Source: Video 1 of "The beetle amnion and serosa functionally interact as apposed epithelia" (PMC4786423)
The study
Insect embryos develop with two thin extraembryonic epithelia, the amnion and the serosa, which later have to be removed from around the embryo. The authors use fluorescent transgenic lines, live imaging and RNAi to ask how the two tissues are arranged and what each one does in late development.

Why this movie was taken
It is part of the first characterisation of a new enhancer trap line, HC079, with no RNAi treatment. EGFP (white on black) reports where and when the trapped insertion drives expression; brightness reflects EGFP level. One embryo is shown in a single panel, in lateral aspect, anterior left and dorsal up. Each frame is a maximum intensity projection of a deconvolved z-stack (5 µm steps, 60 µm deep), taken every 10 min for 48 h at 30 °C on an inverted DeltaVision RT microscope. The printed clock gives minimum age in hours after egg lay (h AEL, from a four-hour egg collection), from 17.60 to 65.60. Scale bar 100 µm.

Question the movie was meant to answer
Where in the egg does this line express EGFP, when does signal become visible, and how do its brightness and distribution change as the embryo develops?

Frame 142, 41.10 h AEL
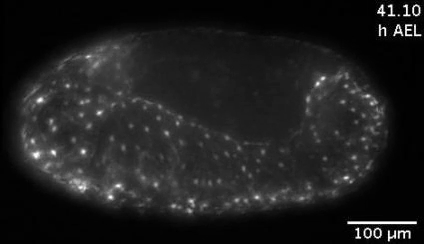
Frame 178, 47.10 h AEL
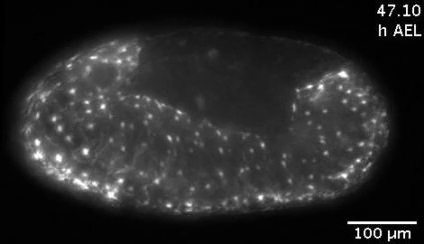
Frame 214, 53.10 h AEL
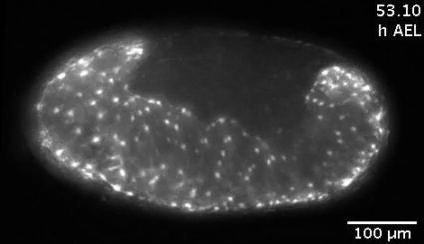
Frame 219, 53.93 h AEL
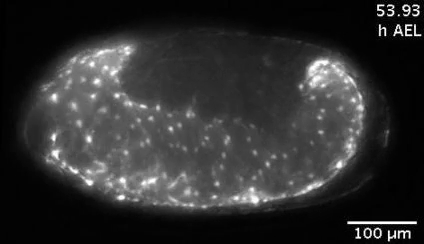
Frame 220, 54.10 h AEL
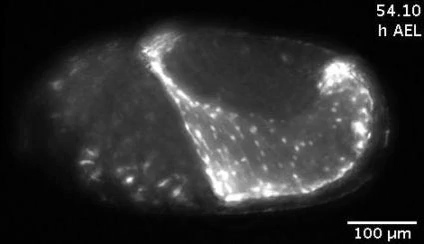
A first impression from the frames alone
A round area without nuclei, ringed by label, sits in the dorsal-anterior amnion for hours, then narrows and fills in before rupture. Frames: a faint ring-like outline appears in the diffuse patch at about 36.8 h and again near 39.4 h. From about 44.9 to 49.1 h it is a clear dark oval, roughly 40 µm across, bordered by bright nuclei. By 51.8-53.9 h it is smaller and flatter, and is smooth grey, brighter than the yolk but still without bright nuclei. It disappears into the gathered bundle at 54.1 h. The notes treat this patch as uniform amnion. Inference: it could be a window where the amnion has not met behind the head and later narrows, a bulge of head lobe or yolk that pushes the sheet out of focus, or one very large, thin cell. A narrowing window would mean that the amnion locally remodels its border over the yolk well before withdrawal.

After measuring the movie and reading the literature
Dim, nucleus-poor oval behind the beetle embryo's head
In one beetle embryo a dim oval without bright nuclei sat for about eleven hours in the thin membrane behind the head, but it was as bright as the rest of the head membrane and brighter than bare yolk, which speaks against an opening, although what makes it dim was not tested.

What could not be tested comes first: there are no optical sections, no membrane marker and no view of the other side. So the cause of this oval is not shown, and everything below about Video 1 rests on one embryo.

The amnion is a thin sheet around the embryo that ends at the edge of the dorsal yolk. The first reader saw a round area without nuclei in it behind the head and asked whether it is a gap that narrows before rupture.

The oval is there. From frame 150 to 216 its floor is darker than its ring in 67 of 67 frames, with nucleus-bright pixels at its centre in only 1. It is clearest at frames 172-182, about 50 um between ring crests. The ring-like outlines at frames 116-134 lie elsewhere, are bright, not dark, and break up first. Narrowing is mostly late flattening and is measured poorly. Floor and ring brighten together.

A gap onto yolk is disfavoured. The floor exceeds the brightest 1% of yolk in 66 of 67 frames, and relative to yolk it reaches 0.87-1.53 of the head-amnion signal. The same ratio in a true opening, the rupture in Video 2, is 0.11-0.23. That control is a single event on another microscope, and ring blur may supply much of the floor, so a gap keeps about 10%.

Two ordinary readings remain. One is a large, weakly labelled cell or small group in an unbroken sheet (inferred, about 45%). The oval drifts with the tissue below it, and the paper shows a dim amniotic cell and says that brightness varies between cells of a continuous sheet. The other is membrane draped over the head, which puts nuclei out of focus (about 35%); the oval lies where the amnion leaves the serosa to reach the head.

Video 2 helps little. It has a dim field on the dorsal head, above clean yolk in 24 of 24 frames, but it lies further forward and is dimmer relative to its amnion. A moving spot there follows the field's margin and does not prove a nucleus within it. The second published embryo, Figure 1A, has no obvious oval.

All figures of the paper were viewed. The patch appears in Figure 1-figure supplement 1 F without comment. What is left as new is one unexplained dim oval in one embryo, probably ordinary amnion variation. Interest is low.

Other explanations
1) Head topography, untested (about 35%): amnion draped over, or held off, a head lobe at the head/yolk corner, where the paper draws a free dorsal amnion rim. For: location; fast shape changes during retraction; dome outlines on the head in Video 2 and Figure 4C. Against: drift with the tissue below it more than with the lateral head, which a moving head could also give.
2) Real window onto yolk (about 10%). Against: 66 of 67 frames above yolk p99, ratio 0.87-1.53. The same ratio in a known opening (Video 2 rupture, frames 30-32) is 0.11-0.23. Not excluded: Video 1 has different optics, a projection can add a far-side sheet, and ring blur adds light. n = 1 opening as control.
3) Display, compression or deconvolution artefact (about 5%): against, 67 consecutive frames and movement with tissue.
4) Other or mixed causes (about 5%).
The late brightening needs no separate process: ring and floor rise together as tissue gathers.

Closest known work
PMC4786423 (source, opened): nearest. Same line; a continuous amnion with large and dim cells. Left over: a dim oval in the dorsal-anterior amnion, one embryo, cause unknown. PMC3828757 (opened, passages only): Tribolium amnion and serosa in dorsal closure; the passages read contain no such oval. PMC4117572, PMC11274815, PMC7645651 (not opened, abstracts only): serosal regionalisation, identity or rearrangement, leads only.

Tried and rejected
Bare yolk showing through: disfavoured. Linking frame 116-134 rings to the oval: not supported. Seed-minimum tracking before about frame 146 followed another dark gap (y 90-97), so those rows of a check are unused; frame 218 is gathered tissue. First Video 2 yolk test gave field above yolk p99 in only 7 of 24 frames; that yolk box held bright dorsal spikes (p99 up to 110), and a clean box gave 24 of 24. My first draft said a nucleus crosses the Video 2 field; tracking places the spot at its upper margin, so this is withdrawn as proof. The Video 2 box is fixed while the field moves, so its late fall (0.25, 0.18) may be sampling or real dimming. Blur model kept as weak evidence. Checks failed in code.

